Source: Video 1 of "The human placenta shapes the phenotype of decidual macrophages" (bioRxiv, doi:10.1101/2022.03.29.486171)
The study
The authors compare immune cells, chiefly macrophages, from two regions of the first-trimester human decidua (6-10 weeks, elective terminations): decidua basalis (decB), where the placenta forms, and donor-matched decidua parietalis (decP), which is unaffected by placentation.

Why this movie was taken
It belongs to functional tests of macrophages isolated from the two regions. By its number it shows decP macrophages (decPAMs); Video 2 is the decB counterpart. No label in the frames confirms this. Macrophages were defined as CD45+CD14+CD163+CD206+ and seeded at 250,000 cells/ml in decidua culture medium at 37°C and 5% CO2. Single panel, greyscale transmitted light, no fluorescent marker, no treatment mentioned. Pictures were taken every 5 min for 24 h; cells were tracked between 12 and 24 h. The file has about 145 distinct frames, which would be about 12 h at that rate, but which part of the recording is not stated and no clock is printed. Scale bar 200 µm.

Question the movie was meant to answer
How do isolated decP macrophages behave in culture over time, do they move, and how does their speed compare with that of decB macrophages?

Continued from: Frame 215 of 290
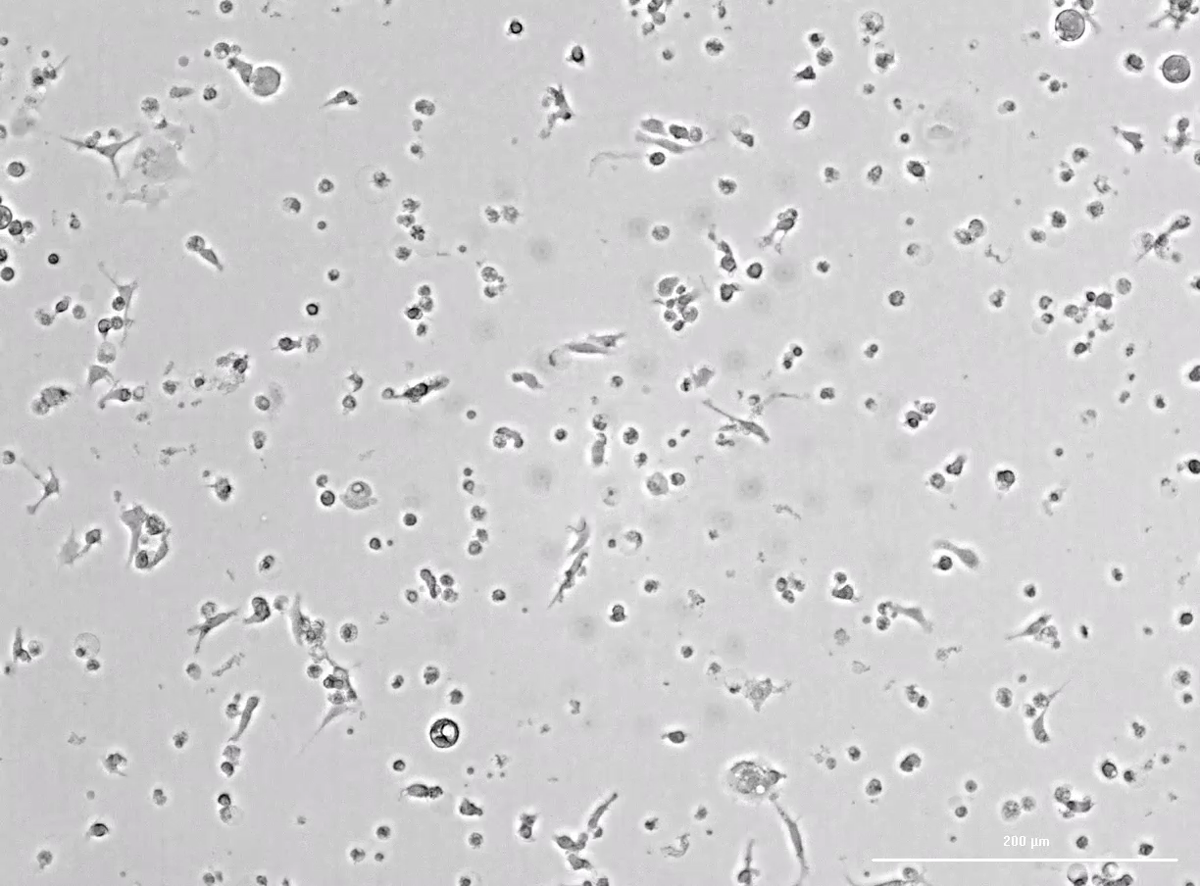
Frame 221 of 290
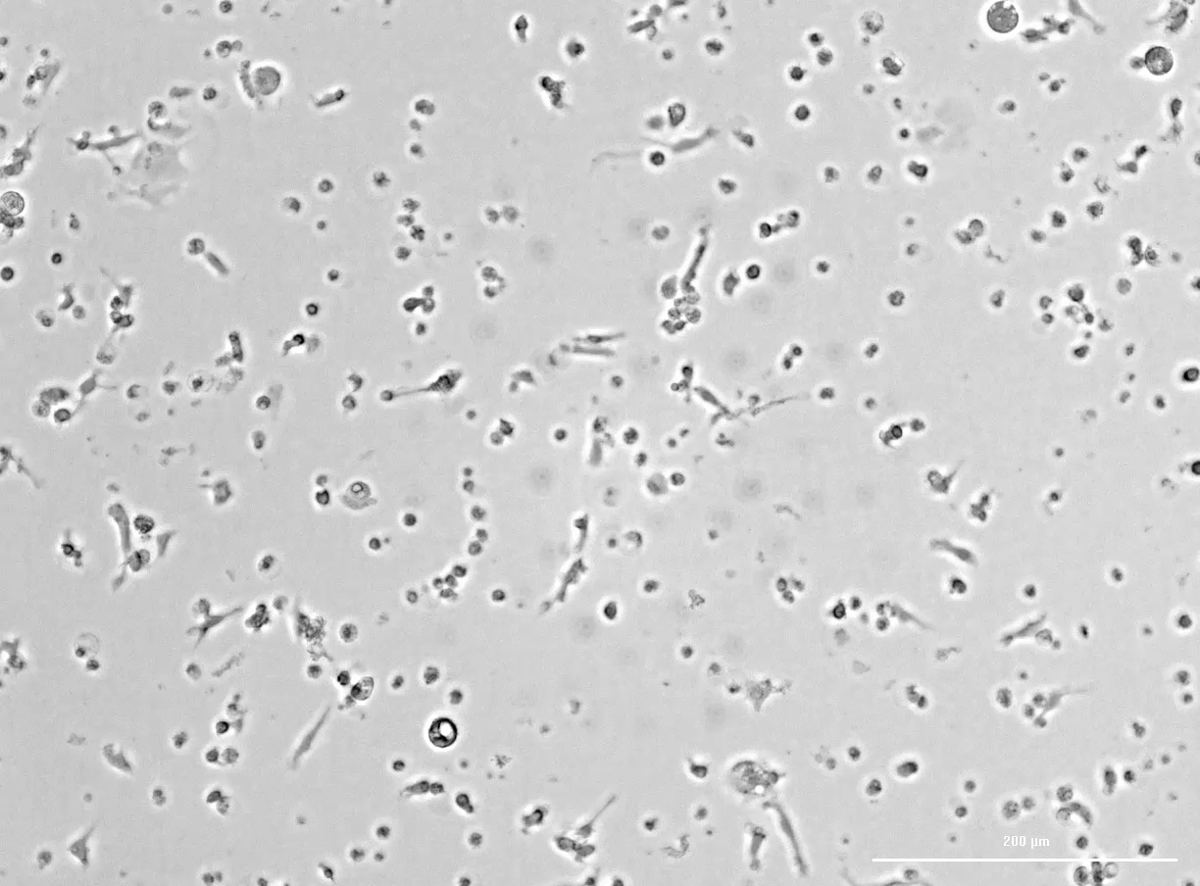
The macrophages are still engaging and releasing neighbours, and the possible embrace at the left ends without uptake. Over roughly 15 min at the stated interval, the flattened cell curved around two round cells first bunches up, then straightens into a spindle. Two round cells remain distinct beside it, which favours probing or adhesion over completed engulfment. Above, the compact cell that had returned to the left-hand group leaves it again and covers about 50 µm in 15 min, close to 3 µm/min, to arrive beside a granular clump.

At the lower end of the lower-left cluster, the tapered macrophage goes out once more and stands separate, about 45 µm long. The old rosette barely moves, but a cell at its upper margin lengthens to about 40 µm, showing that an active macrophage can polarise there without dragging the rest.

Near the upper right edge, a swollen round cell about 20 µm wide shifts roughly 40 µm while other round cells stay put. Attached macrophages may be pushing or pulling it, since active cells now lie close by, but rolling of a loosely attached cell is also possible. To its right, a small dark macrophage makes contact with a second swollen cell and stays on it.

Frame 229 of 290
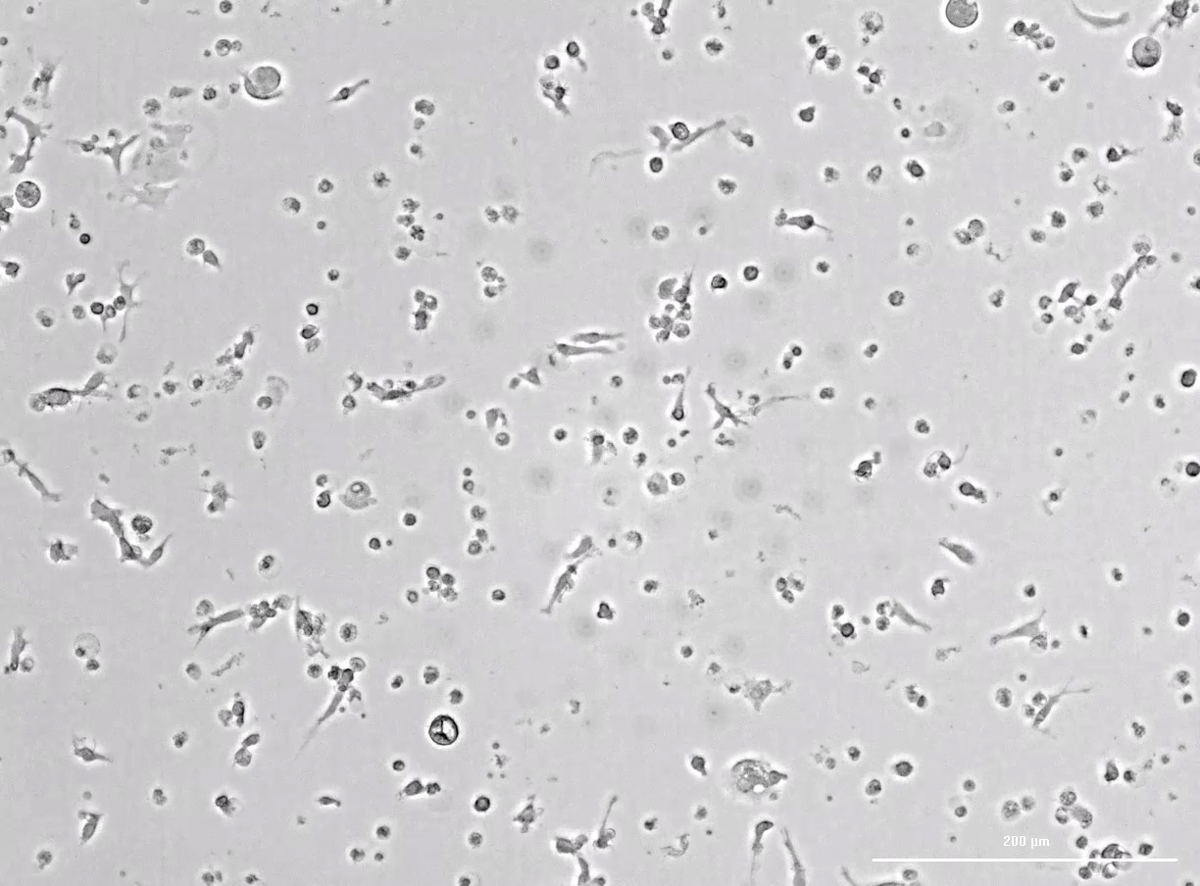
The macrophages stay in probe-and-reset mode, and the lower-left cell shows it most regularly. The tapered macrophage stays apart for most of this interval (roughly 20 min at the stated interval), then carries its bulk back up to the cluster, leaving a thin tail below. Its front is thus lost and remade at the other end on a timescale of about half an hour. The rosette's extended upper cell also contracts, leaving the group in place.

In the left-hand group, the dark macrophage that had run to the granular clump merges with it in outline. The clump gives way to a flattened fan, then a spindle containing a dark oval body, with one round cell still separate beside it. This is a good candidate for engulfment, but a nucleus or an overlying cell would look similar. Near the upper left, a thin macrophage comes to curve beneath a swollen cell like a phagocytic cup, but the swollen cell remains intact.

Near the upper right edge, the swollen round cell moves another 25 µm or so at a steady pace with no elongated cell visibly attached, which weakens my pushing-or-pulling idea and favours rolling, though amoeboid crawling remains possible.

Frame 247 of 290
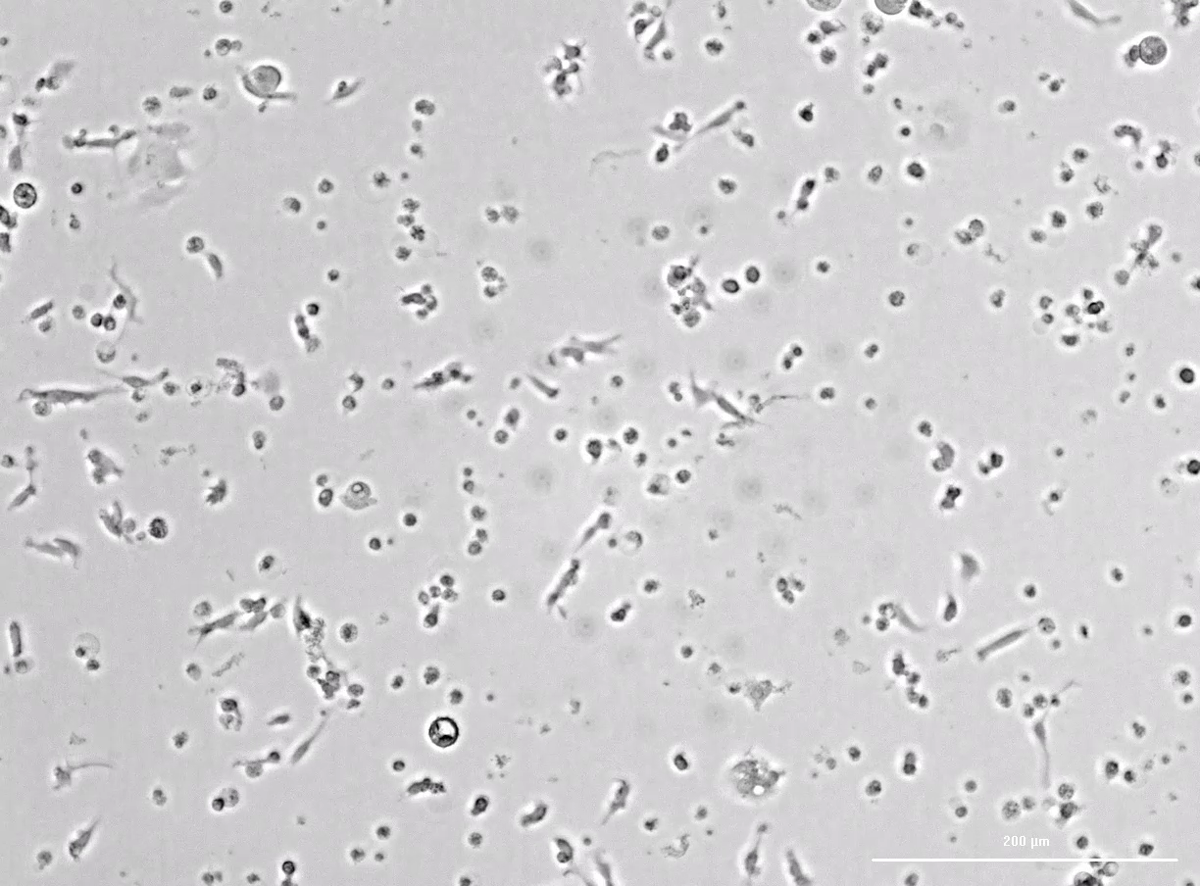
The macrophages still couple escape to return, and the old rosette shows it clearly. Over roughly 45 min at the stated interval, one cell leaves its side, reaches about 40 µm away with a long thin process back toward the group, then compacts and rejoins. The rosette stays put, so it seems to act as an adhesive base that active cells leave and re-enter. At the lower-left cluster, the tapered macrophage makes one full excursion and return along its usual line and is out again by the end, keeping its half-hour rhythm. Either a tether or a newly dominant front could bring such cells back.

To the right, an isolated spiky macrophage lingers for about 25 min, then probably covers about 40–50 µm in 5–10 min to join a pair, which soon loosens into three separate cells. Contact again pauses travel only briefly.

In the left-hand group, the flattened cell stretches to about 65 µm with a round cell distinct beside it, and its dark oval body flattens away, weakening my engulfment candidate. Two swollen cells stay intact despite long contact: the one near the upper left above its curved neighbour, and one near the right edge with a dark macrophage moving over it.

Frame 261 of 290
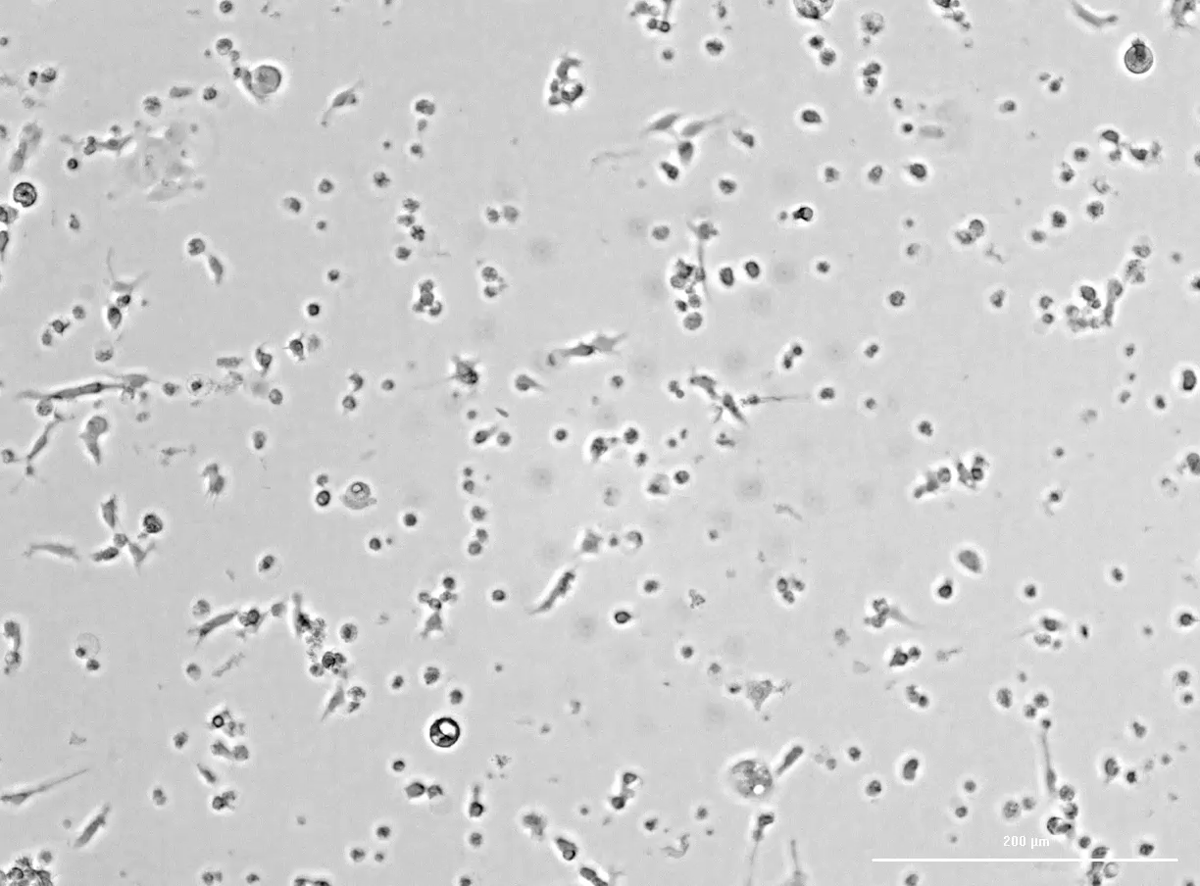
The macrophages are still regrouping through short excursions, and the cells that had loosened on the right now regather. Over roughly 35 min at the stated interval, one spiky member moves about 45 µm away, then returns some 25–30 µm in the last 5 min, ending in a chain with its former neighbours. One round cell in that chain hardly moves, so it may serve as a passive foothold while active cells reverse around it.

Farther right, an elongated macrophage extends toward a cluster of round cells, then shifts its bulk down and arches along the cluster's side; adhesion or probing would fit. Late on, the old rosette sends out a cell with a process about 40 µm long while the rest stays put. The lower-left macrophage goes out and back once more.

Near the upper left, the thin macrophage swings from the underside of the swollen cell to its flank and anchors its other end on two small round cells, but does not let go. The swollen cell remains intact. After more than an hour of cup-like contact, the macrophage has repositioned without closing around its partner, so touching alone is a poor indicator of uptake here.

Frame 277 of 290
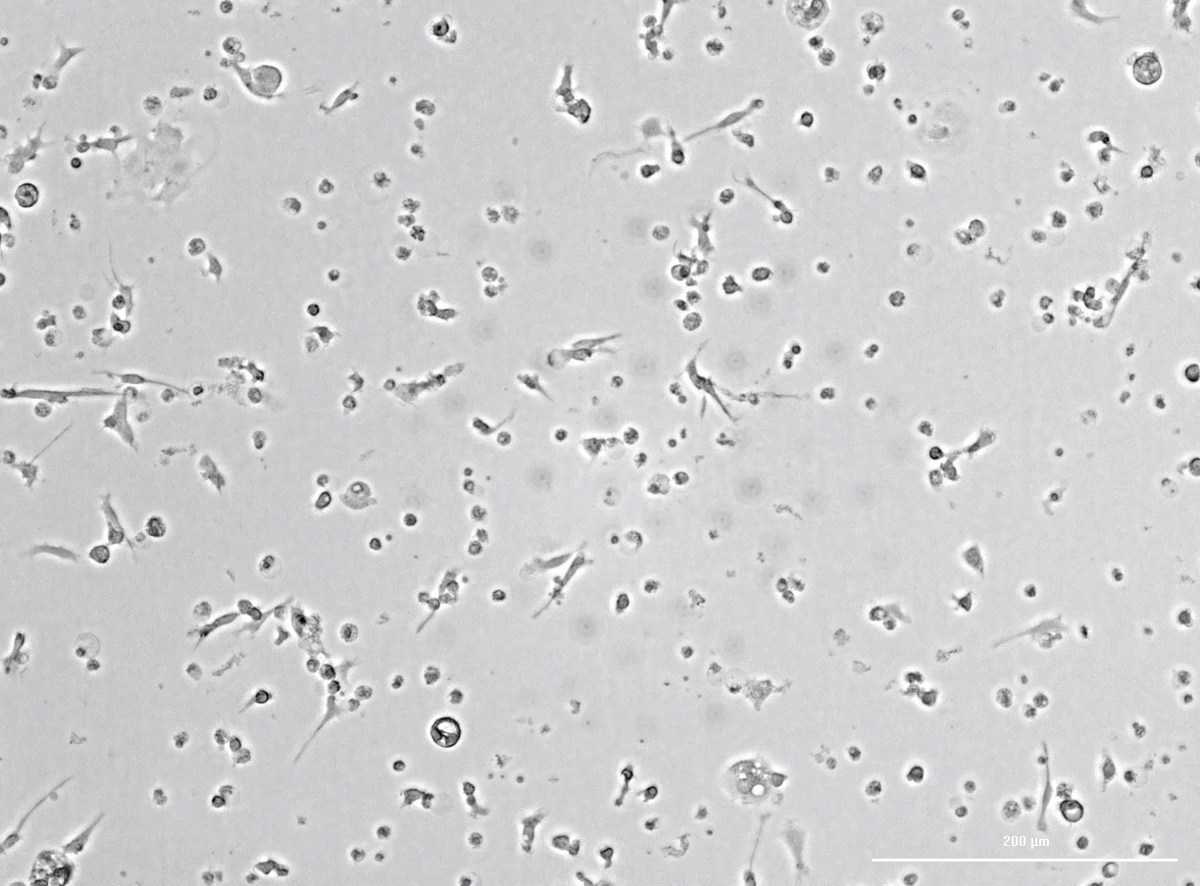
The macrophages remain motile but not directional. Over roughly 40 min at the stated interval, the cell sent out by the old rosette stretches until it bridges some 55 µm to a stationary round cell and touches a spiky macrophage beyond. It then withdraws into the rosette within about 10–15 min, leaving both partners in place. The lower-left macrophage makes another of its regular trips: it stretches, separates, compacts about 45 µm from its start and comes back with its thin tail pointing the way it came. In both, a long process is followed by quick withdrawal, fitting stored tension or a newly dominant front, though force is not visible.

Left of the central spindle, a spiky macrophage shows polarity producing travel. It first sends a long process leftward, then its bulk follows by about 25 µm, so here the probe became the front.

Below, a flattened cell elongates along its spindle-shaped neighbour until both lie side by side, probably guided by contact. An elongated macrophage shortens against the swollen granular body near the lower edge, whose pale vacuoles now stand out, while a spindle below withdraws its body from it. Cell and target remain distinguishable, so this is close contact without demonstrated uptake.

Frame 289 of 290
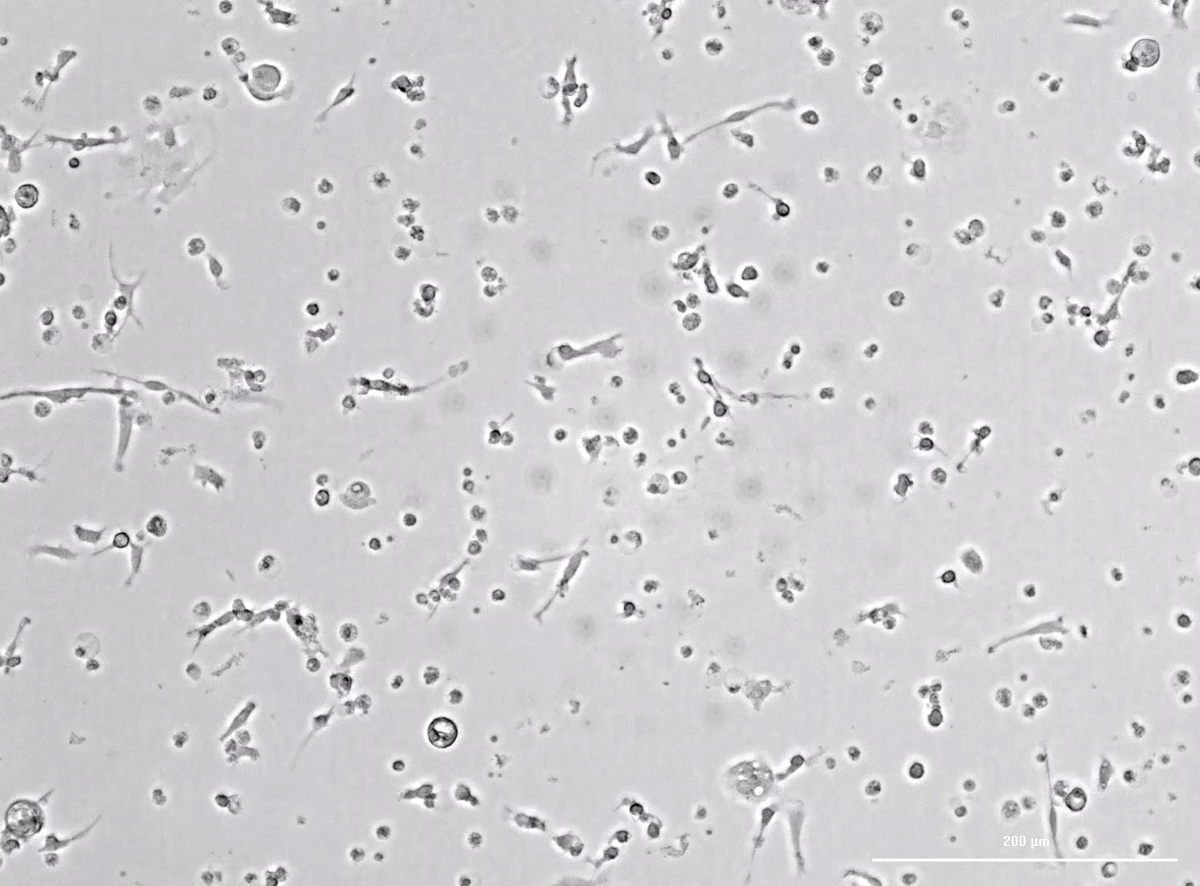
The macrophages end the recording still exploratory, neither settling nor migrating steadily. Over roughly 30 min at the stated interval, the regathered chain on the right breaks up again. Its elongated member separates within about 5 min, while the others spread, bridge to a nearby round cell and finally part, one ending about 25 µm away. Above it, a macrophage with a tail compacts, spreads and regains a similar tail almost in place, so repeated shape change again yields little travel.

At the lower-left edge, a large vacuolated body ringed by small, irregular cells shifts about 35 µm. It was already moving into view before elongated macrophages touched it, so they need not be the cause; its own attached cells could carry it, or it may roll. In the lower centre, two spindles extend back up to the rim of the other vacuolated body as the dark cell on its flank stretches away: visits that come and go, not lasting capture. Neither body shows uptake.

Overall, these presumed decPAMs do move, in short, reversible bursts, while many round cells stay put. Average speed would therefore depend on which cells are tracked, and whether decB cells are faster needs the matching movie.

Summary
Macrophages crawl by pushing out an actin-driven front, gripping the dish through integrins and pulling in the rear with myosin. That machinery is known from other work and is unlabelled here. Times assume 5 min per distinct picture. At the start (frame 1), most cells are round and weakly attached, with only a few spindle-shaped or flattened. A minority is fast from the outset: within the first 25 min one cell moves at about 4 µm/min between pictures but keeps doubling back (frame 11). In the first 3 h, others tow round or granular partners 45–70 µm (frames 31, 49), and one shuttles along its own 60 µm process (frame 71). Around 3–4 h (frame 93), a rosette moves about 60 µm as a unit, then stalls. For the rest of the movie, bursts of 35–60 µm lasting 5–15 min are often ended by contact or undone by reversal. From about 8 h, one macrophage at the lower-left cluster goes out and back about every 30 min until the end. Elongated cells roughly double in number over the 12 h. About four in ten of the starting cell bodies are still recognisable in the same place at the end. No engulfment is demonstrated, although a macrophage, probably the same one, works at one patch of granular debris from about 2.5 h onward.

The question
The movie answers the question partly. These cells survive in culture, adhere, polarise and move without added treatment, but intermittently and with frequent reversals. Frames 31, 71, 93, 123, 201 and 215 show clear displacements; frames 187, 229 and 247 show returns that cancel them. Conspicuous movers reach 1–2 µm/min over 40–50 min and 3–4 µm/min or more in bursts, much as early as late. The population is slower: following every cell body, still or moving, gives a median near 0.14 µm/min and about 0.7 µm/min for the fastest tenth. The authors' text names Video 1 as decPAMs and reports that they move significantly faster than the decBAMs of Video 2. The same rough tracking of Video 2 gives no lower values (median about 0.19, fastest tenth about 0.8 µm/min). My tracking includes inert bodies and confuses cells in clumps, and one movie per region says little about donors, so it neither confirms nor refutes their result. It shows how much the answer depends on which cells are chosen. The 12 h length fits the 12–24 h tracking window, but no clock confirms it.

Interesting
1. Elongation increases with time: strongly elongated cells or cell chains rise from about 18 to 38 per field between the first and last quarters. In Video 2 the same count starts near 37 and stays flat. Round cells can be seen spreading (frame 187). I am confident of the trend, not its cause: maturing adhesions, a changing state in culture, or contaminating stromal cells. Test: repeat over donors with live CD14/CD206 staining, and vimentin or CD45 afterwards.

2. Reversal can be rhythmic. The lower-left macrophage repeats trips of about 40 µm along one line for eight cycles in 4 h (frames 199–289). In melanoma cells, fronts at opposite ends can oscillate out of phase, explained by models that couple Rac and Rho to adhesion (PMC5436877); the same logic here is a guess. The rhythm is clear in this cell, and unmeasured in others. Test: image every 30 s with an actin or Rho reporter, and inhibit Rho kinase.

3. Active macrophages carry passive cells: single passengers (frames 31, 49, 159), a pair later dropped at a cluster (frames 187, 201) and a rosette (frame 93). The joint movement is clear; towing by adhesion is the likeliest mechanism. It also means that some tracked "movers" may be passengers. Test: mix two dye-labelled populations, and block integrins or myosin II.

